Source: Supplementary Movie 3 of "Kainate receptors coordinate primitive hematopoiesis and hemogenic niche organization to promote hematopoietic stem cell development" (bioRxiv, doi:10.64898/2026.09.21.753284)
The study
The authors reduce kainate receptors (glutamate-gated ion channels best known from neurons) in zebrafish embryos, using morpholinos, CRISPR or inhibitors, and examine blood cells, vessels and blood stem and progenitor cells (HSPCs).

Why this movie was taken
It belongs to a set of three live recordings of the dorsal aorta region: control, grik1b morphant and grik5 morphant. Nothing in the frames names the condition; from the listed order this should be the grik5 morphant, but that is inferred. The embryo is flk1:mCherry;runx1:eGFP: endothelial cells are magenta (pseudocolored mCherry) and the HSPC reporter runx1:eGFP is green. HSPCs arise from endothelium in the ventral wall of the dorsal aorta, where cells carrying both markers can be seen budding. Single panel, spinning-disk confocal, merged maximum projection of 11 planes 5 µm apart, drift-corrected, one stack every 5 min for 10 h from 30 hpf. The printed clock starts at 0:00:00. Scale bar 20 µm.

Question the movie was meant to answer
What do runx1:eGFP cells do along the dorsal aorta region over these 10 h, and how many bud from the endothelium?

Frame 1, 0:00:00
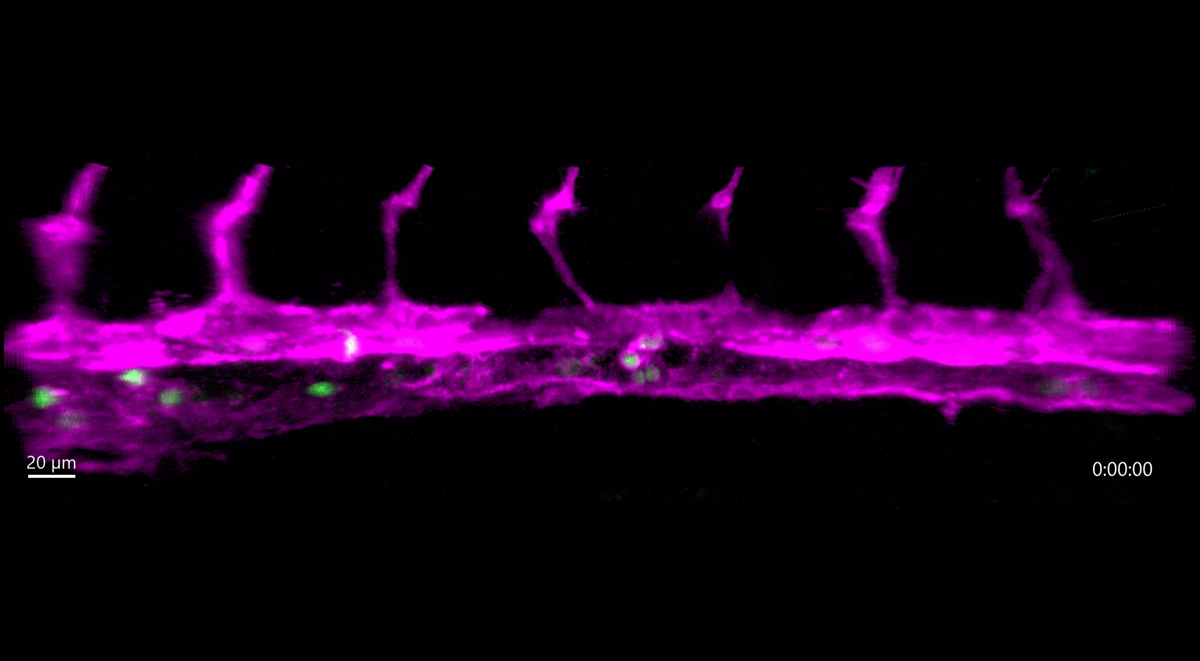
The trunk circulation here is two stacked vessels. The dorsal aorta is the strongly flk1:mCherry-positive upper tube and gives off the intersegmental vessels between somites; the dimmer vessel beneath it is the axial vein, carrying blood back. Known from other work, some endothelial cells in the aortic floor switch on runx1 under flow, Notch and inflammatory signals. They bend or round out of the wall toward the vein and leave as HSPCs (endothelial-to-hematopoietic transition, EHT); some divide on the way (PMC11136496). They then enter the vein and seed the caudal hematopoietic tissue. The movie asks whether this still happens when a kainate receptor subunit, probably Grik5, is reduced.

At 30 hpf, about when budding normally begins, strongly labelled cells are few. One double-positive cell lies in the aortic floor, a good candidate for hemogenic endothelium. At mid-trunk a second floor cell carries a crescent of runx1:eGFP open toward the aortic lumen, a shape typical of a cell bending out. A round eGFP cell with an mCherry rim already sits beside it, at the aorta–vein boundary. Many dimmer round cells, part of about 30 labelled bodies in all, lie mostly in the vein. These are probably primitive blood cells, since runx1 reporter protein lingers in primitive erythrocytes (PMC6687740, another reporter line). A projection cannot separate wall from lumen, and one frame shows no budding.

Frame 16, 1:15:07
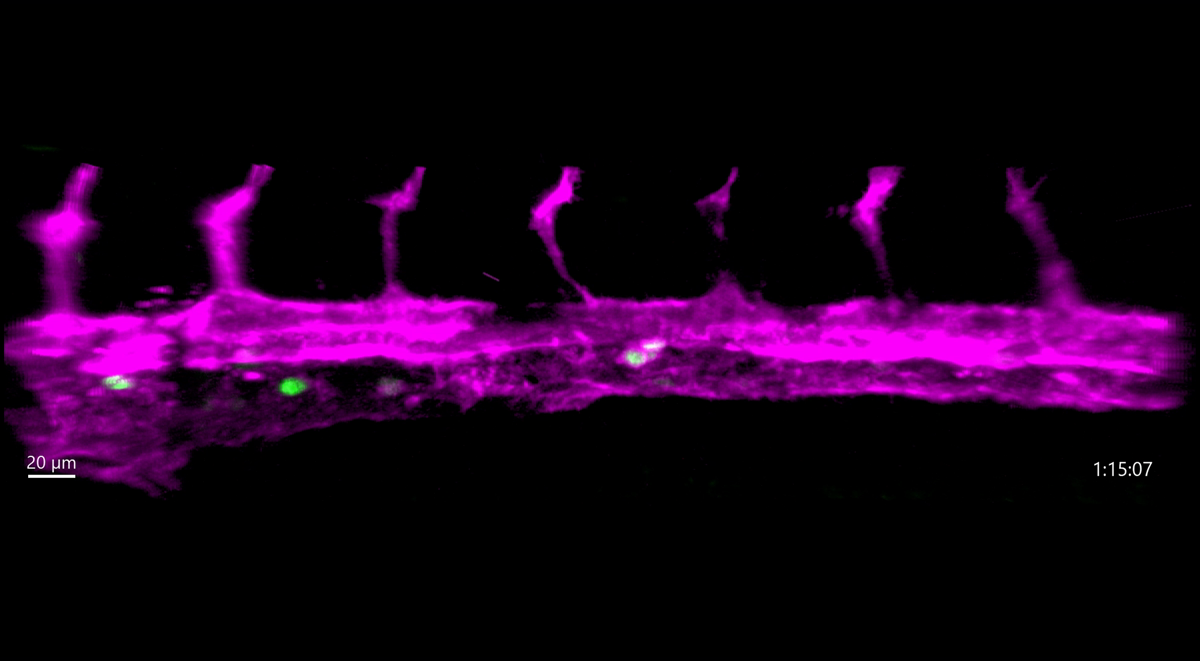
The mid-trunk floor cell goes through what looks like the last steps of EHT, the most probable emergence so far. Until about 0:35 its runx1:eGFP is a crescent 9–10 µm wide, open toward the aortic lumen, and its mCherry runs into the aortic wall. It closes into a compact body by 0:45, and by 1:00–1:10 a bright double-positive body lies just under the floor, with weaker mCherry above it. Crescent-shaped bending that keeps the luminal membrane until release is the known course (PMC11136496), but a projection cannot show that the wall sealed behind it. The rounder neighbour stays in place throughout.

The other floor cell holds its signal until about 0:45, then fades and is undetectable by 1:10. It may have switched off the reporter, died or left the imaged depth; I see no fragments.

The vein meanwhile empties of labelled blood. About 40 mostly dim eGFP bodies linger from stack to stack, a crowd fills the wider stretch at 0:55, and only about 15 bodies remain by 1:15. The mid-trunk pair stays as bright as before, so this is not bleaching; slow or stalled primitive blood cells were probably swept on. One bright eGFP-only cell lodges in the vein from 1:00 and moves only about 10 µm in 15 minutes, which suggests adhesion or crawling.

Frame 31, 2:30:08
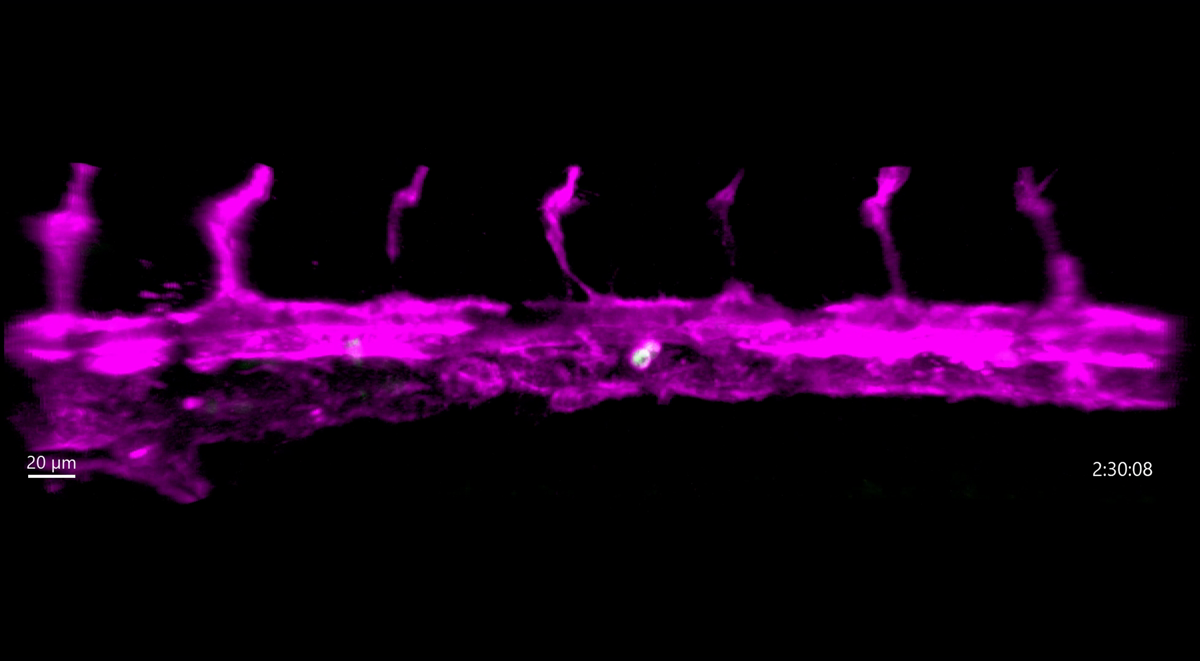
The runx1:eGFP cell in the aortic floor lights up again, so it was probably never lost. From 1:40 a double-positive signal grows within about 2 µm of the site where the first candidate faded half an hour earlier. It starts as a streak, becomes a wedge by 2:15 and holds position. Depth or reporter changes in one hemogenic endothelial cell explain this most simply, although a neighbour switching on is possible.

The mid-trunk pair stays anchored beneath the floor. Its upper cell hangs a small eGFP body on a fine thread at 1:40, not seen later, which could be a process or a fragment. At 2:05 its eGFP spreads thin and then overlaps the round lower cell, leaving an mCherry-rich part above. It therefore moves slightly farther from the aorta, but neither cell leaves.

Other labelled cells pass through. Rows of evenly spaced spots at 1:20–1:25 are probably single moving cells caught in successive planes. The eGFP-only venous cell barely moves until 1:30, then covers about 25 µm in ten minutes and is gone; a second, double-positive venous cell slides the same way. A very bright double-positive cell appears over the aorta at 1:45 and travels nearly 50 µm the opposite way by 2:25. These directions fit flow in the two vessels, but the slow, uneven pace suggests adhesion or crawling.

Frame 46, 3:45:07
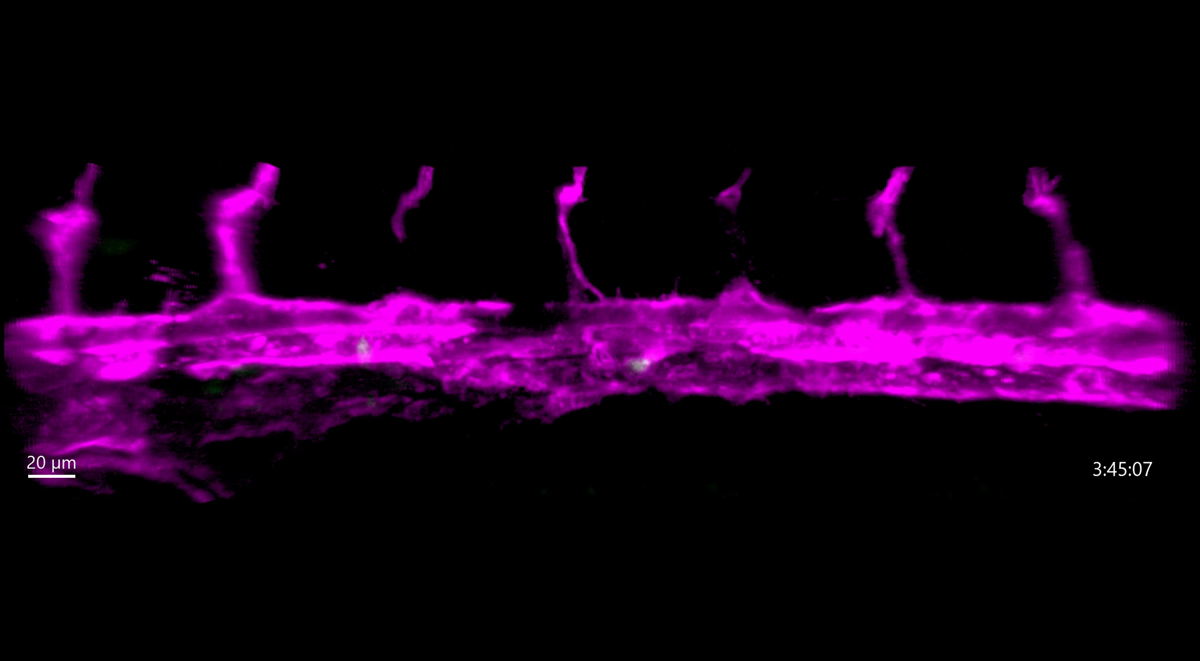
The mid-trunk cells press together beneath the aortic floor and their runx1:eGFP then fades in place; none is seen to leave. At 2:40 a bright round eGFP cell and a dimmer round eGFP body lie side by side, with an mCherry-rich body almost free of eGFP above them, toward the aorta. The dimmer body probably belongs to the former upper cell, now level with its neighbour on the vein side, which fits a cell that has left the wall but stays lodged under it. In other embryos newly emerged cells also remain beneath the aortic floor for some time (PMC11136496).

The two outlines merge from about 3:10 into one compact body at 3:20, and from 3:35 the eGFP drops to a dim, irregular patch. Death would look like this, and so would a cell sinking out of the imaged depth. In runx1-deficient embryos, cells attempting this transition are reported to burst, but I see neither a burst nor fragments, so fading alone does not decide it.

The double-positive cell in the aortic floor persists, drawn from a wedge into an oval but unbent. In the vein, eGFP signals are only faint and fleeting, so few labelled cells are lodging there.

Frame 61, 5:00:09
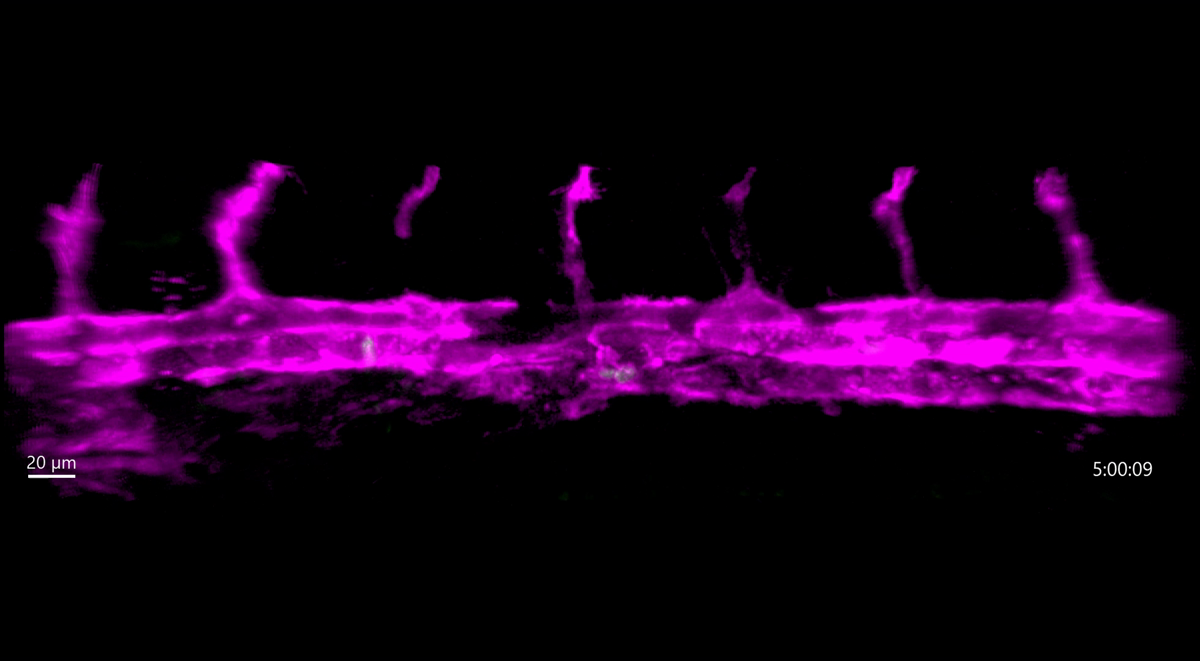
The mid-trunk runx1:eGFP signal recovers, so the fading was not simply a cell dying. It is bright and compact again at the aorta–vein boundary by 4:00–4:05, most easily explained by a living cell changing depth or shape. From 4:25 it dims and spreads into two lobes, plain at 4:40–4:45. By 5:00 two adjoining smooth bodies, together about 11 µm across if drawn as one disc, lie about 10 µm farther along and slightly deeper toward the vein. They look like two cells beginning to part, although lobes of one cell could look similar.

Another endothelial cell seems to be switching on runx1. In the aortic floor on the far side of the mid-trunk, eGFP is undetectable until about 3:30, faint by 4:25 and clear by 5:00 at one fixed place. Slow reporter accumulation fits this rise, though a cell drifting into the imaged depth is possible. The first floor cell stays put and unbent. An eGFP-only cell beneath the aorta shows briefly around 4:20–4:30, probably passing through.

The endothelium is remodelling meanwhile: one mid-trunk intersegmental vessel straightens and thickens at its base, and its neighbour extends fine processes from the aorta. General endothelial inactivity therefore looks an unlikely explanation for scarce budding.

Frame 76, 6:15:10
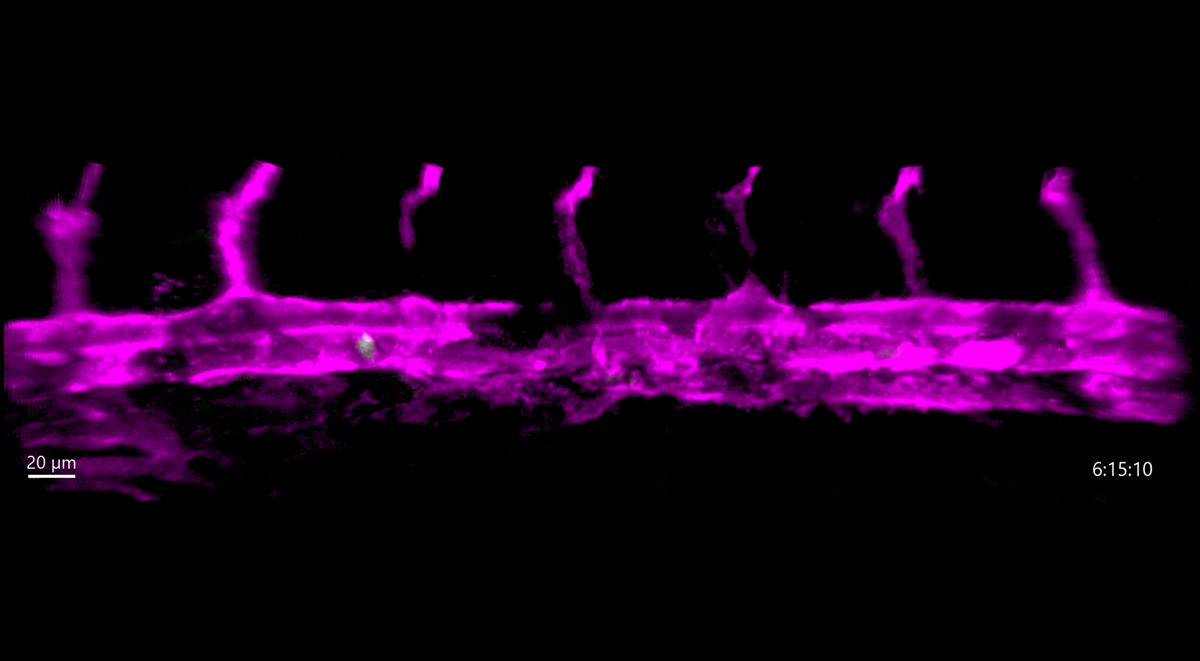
Two rounded runx1:eGFP cells part from the mid-trunk site and move independently through the vein region. At 5:10 two smooth bodies, each about 8 µm across and so of blood-cell size, lie 15 µm apart, and by 5:20 they are 25 µm apart. One then doubles back and fades by 5:35. The other brightens and moves about 16 µm the opposite way by 5:50, becoming two-lobed. Opposite paths and a reversal mean crawling rather than being carried by flow. This is clear separation of cells that had lodged under the aortic floor, and probably completes the emergence of at least one; whether both came from the wall here is not shown.

From 5:55 the remaining signals are smaller, 4–6 µm or less, and faint by 6:15. The cells may be thinning, leaving the imaged depth, or being eaten: macrophages are known to trim or engulf newborn HSPCs (PMC9524573).

The first cell in the aortic floor keeps its place but changes from an elongated streak to a brighter, more compact shape by 6:15, and the newer, dim floor signal persists. A round eGFP cell beneath the aorta at 6:00 is probably the one seen about 100 µm farther along the vein five minutes earlier, passing through.

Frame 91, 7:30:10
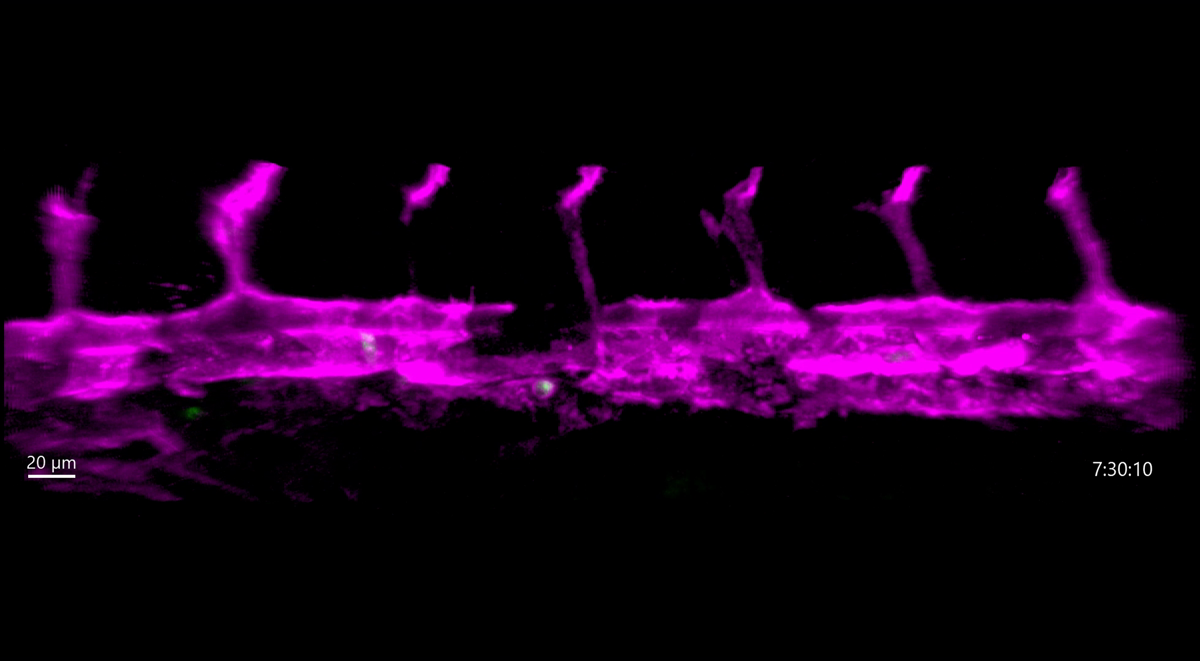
The double-positive cell in the aortic floor appears to divide rather than emerge. It rounds and brightens up to 6:25, and five minutes later is cleaved into two rounded lobes about 6 µm apart with the same total runx1:eGFP. Both lobes lengthen by 6:40 and settle as a two-part patch at the same site by 7:30. Rounding, quick cleavage and re-spreading are what mitosis looks like, and hemogenic endothelium is known to divide before EHT (PMC11136496); without a nuclear label this stays probable. Neither half leaves the wall.

The small mid-trunk eGFP signals creep on rather than vanish. A faint trail shifts about 20 µm along the vein by 6:55 and lingers there until 7:20. A round double-positive cell about 7 µm across lights up beside its end at 7:25–7:30, just beneath the aorta. It may be one of the cells that parted at mid-trunk, returning to the imaged depth, although another cell arriving there is possible. An eGFP-only cell also appears briefly beneath the aorta.

The endothelium stays active: the ventral edge of the aorta pushes out a protrusion that lengthens until 6:50, then draws back. An mCherry-positive, eGFP-negative body below travels about 40 µm in 30 minutes, a crawling pace; it may be a migrating endothelial cell or a phagocyte carrying endothelial debris.

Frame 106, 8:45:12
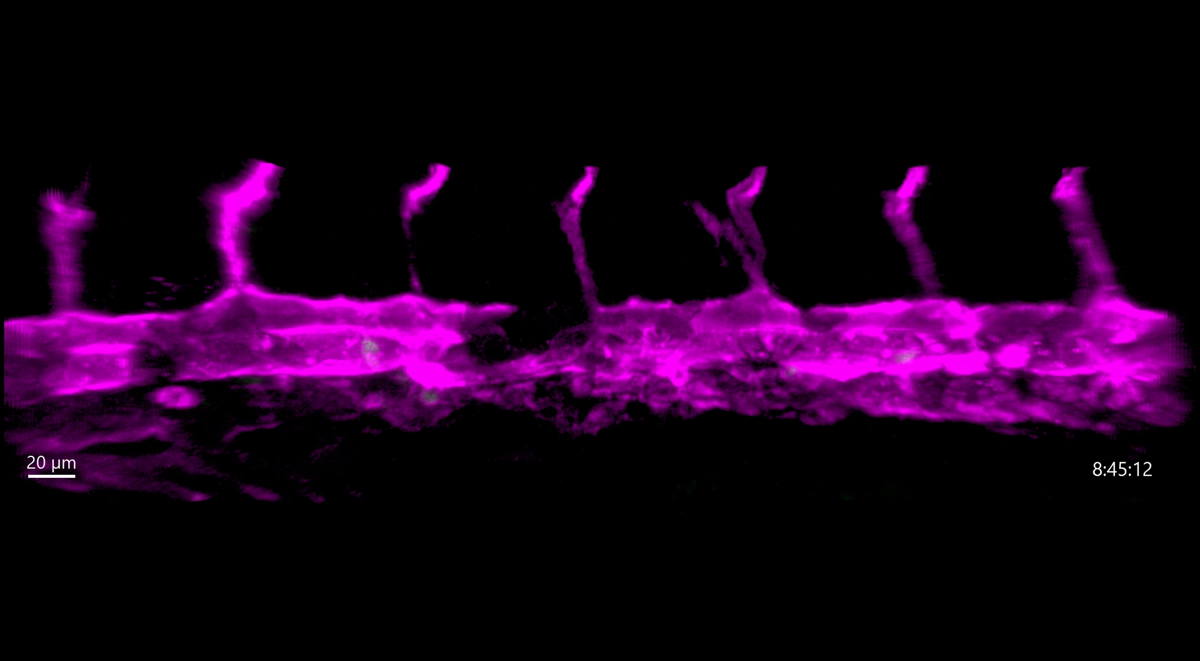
No double-positive cell buds, but an mCherry-positive, eGFP-negative cell comes away from the ventral edge of the aorta. A body flattened along that edge at 8:10 rounds and bulges toward the vein by 8:20–8:30, and is separate by 8:45. The sequence and its hollow look resemble EHT, in which emerging cells can carry a large vacuole (PMC11136496). Without visible runx1:eGFP it cannot be counted as an HSPC, and it may instead be a migrating endothelial cell, or a phagocyte carrying endothelial material that had been pressed against the aorta. Similar bodies come and go farther ventrally, which favours such traffic.

The round double-positive cell beneath the aorta stays for about 50 minutes, dimming and brightening, and shifts only about 10 µm by 8:15, so it is lodged. A fainter signal then lies nearly 40 µm farther along the vein from 8:25, possibly the same cell released and caught again.

The two double-positive patches in the aortic floor hold position. The divided one stretches, then compacts by 8:45; the newer one is brighter than before at 8:15–8:30, then dims a little. Neither detaches.

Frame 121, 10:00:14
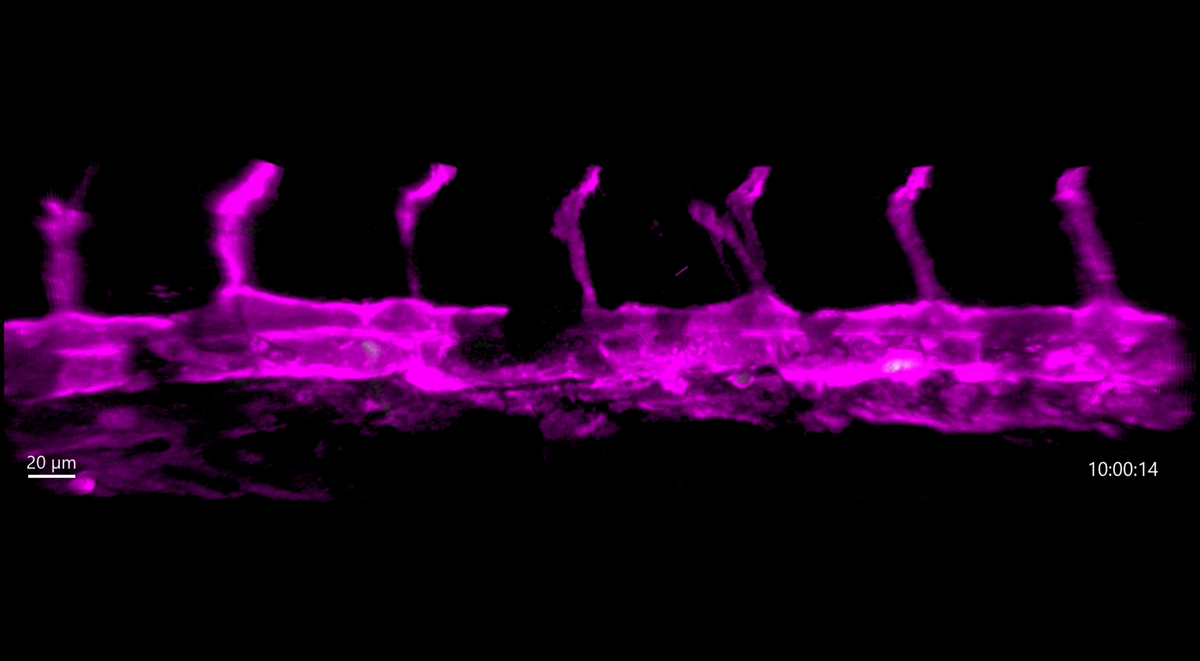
The recording ends with the newer runx1:eGFP cell in the aortic floor rounded and then two-lobed, but still in the wall. Its signal strengthens from about 9:10 into a compact, very bright body at 9:30–9:55. At 10:00 it is a dimmer streak with two peaks about 4 µm apart. Rounding followed by two lobes recalls the probable division of the other floor cell, but a single final frame could equally show a cell stretching or changing depth. That other floor cell persists unbent, while the faint eGFP signal lodged in the vein is gone by 9:35.

The mCherry-only cell moves about 15 µm farther from the aorta by 9:20, then turns and travels nearly 30 µm along the vessels, dimming. This change of direction suggests active crawling and makes a phagocyte somewhat more plausible, though a migrating endothelial cell remains possible.

Over the late hours no labelled cell leaves the floor, while one floor cell has brightened strongly there. Few hemogenic cells and little release fit reduced emergence after probable Grik5 loss, but one segment cannot show it without the control, and budding between stacks or beyond 40 hpf could be missed.

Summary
Known from other work, some endothelial cells in the floor of the dorsal aorta switch on runx1, bend or round out toward the vein and detach as HSPCs. Here strongly labelled floor cells are few at 30 hpf (0:00), while many dim runx1:eGFP cells, probably primitive blood, lie in the vein. These are swept away between 0:55 and 1:15.

At mid-trunk a crescent-shaped floor cell closes and drops just under the aorta (0:35–1:10), beside a round cell already there. They press together (3:20), fade, recover (4:00), and part as two 8 µm bodies that crawl in opposite directions (5:00–5:50). Smaller, fainter signals creep along the vein, and a round double-positive cell appears beside their end at 7:25. The other floor cell goes dark from about 1:10 to 1:40, returns at the same place, and appears to divide at 6:30 without leaving. A third floor cell lights up slowly from about 3:30 and is very bright by 9:30–9:55. Endothelium keeps remodelling.

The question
The runx1:eGFP cells pass through, lodge under the aorta, or stay in its floor and change shape or divide. I count one probable emergence in 10 h, the mid-trunk cell that closes at 0:35–1:10 and parts from its neighbour at 5:00–5:20. The neighbour was already round at the start, so its emergence was not recorded. No other labelled cell leaves the wall.

The movie answers partly. One is a minimum: five-minute sampling, projected depth and faint signal could hide events, and no plane shows the wall sealing behind the cell. In the recording listed as the control, about 9–14 strong eGFP bodies are present throughout, against 9 falling to 1–2 here, where the early ones include blood cells. That fits fewer hemogenic cells as well as less release. It is one embryo each, with condition and display scaling unconfirmed, so it cannot separate less specification from failed release or delay.

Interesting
First, the probable newborn cells stay under the aorta for hours, then crawl apart, shrink in the projection and may reappear at 7:25. They could be lodged HSPCs moving in depth, or cells trimmed or eaten by macrophages, as known in zebrafish (PMC9524573). Confidence is moderate that cells separate, low about their fate. A macrophage line, a caspase reporter and faster unprojected stacks would test this.

Second, the floor cell rounds, cleaves in five minutes and re-spreads in the wall (6:25–7:30). Hemogenic endothelium is known to divide before emergence (PMC11136496), so a cell that divides but does not leave would suggest release, rather than survival, is limiting. Confidence in division is fairly high, in that meaning low. A nuclear marker in controls and morphants would test it.

Third, an mCherry-positive, eGFP-negative body rounds off the ventral edge of the aorta (8:10–8:45), then turns and crawls. It could be a migrating endothelial cell, a phagocyte carrying endothelial debris, or an emerging cell without visible reporter. Separation is fairly clear, but identity is uncertain. Photoconverting aortic endothelium and adding an mpeg1 reporter would distinguish them.

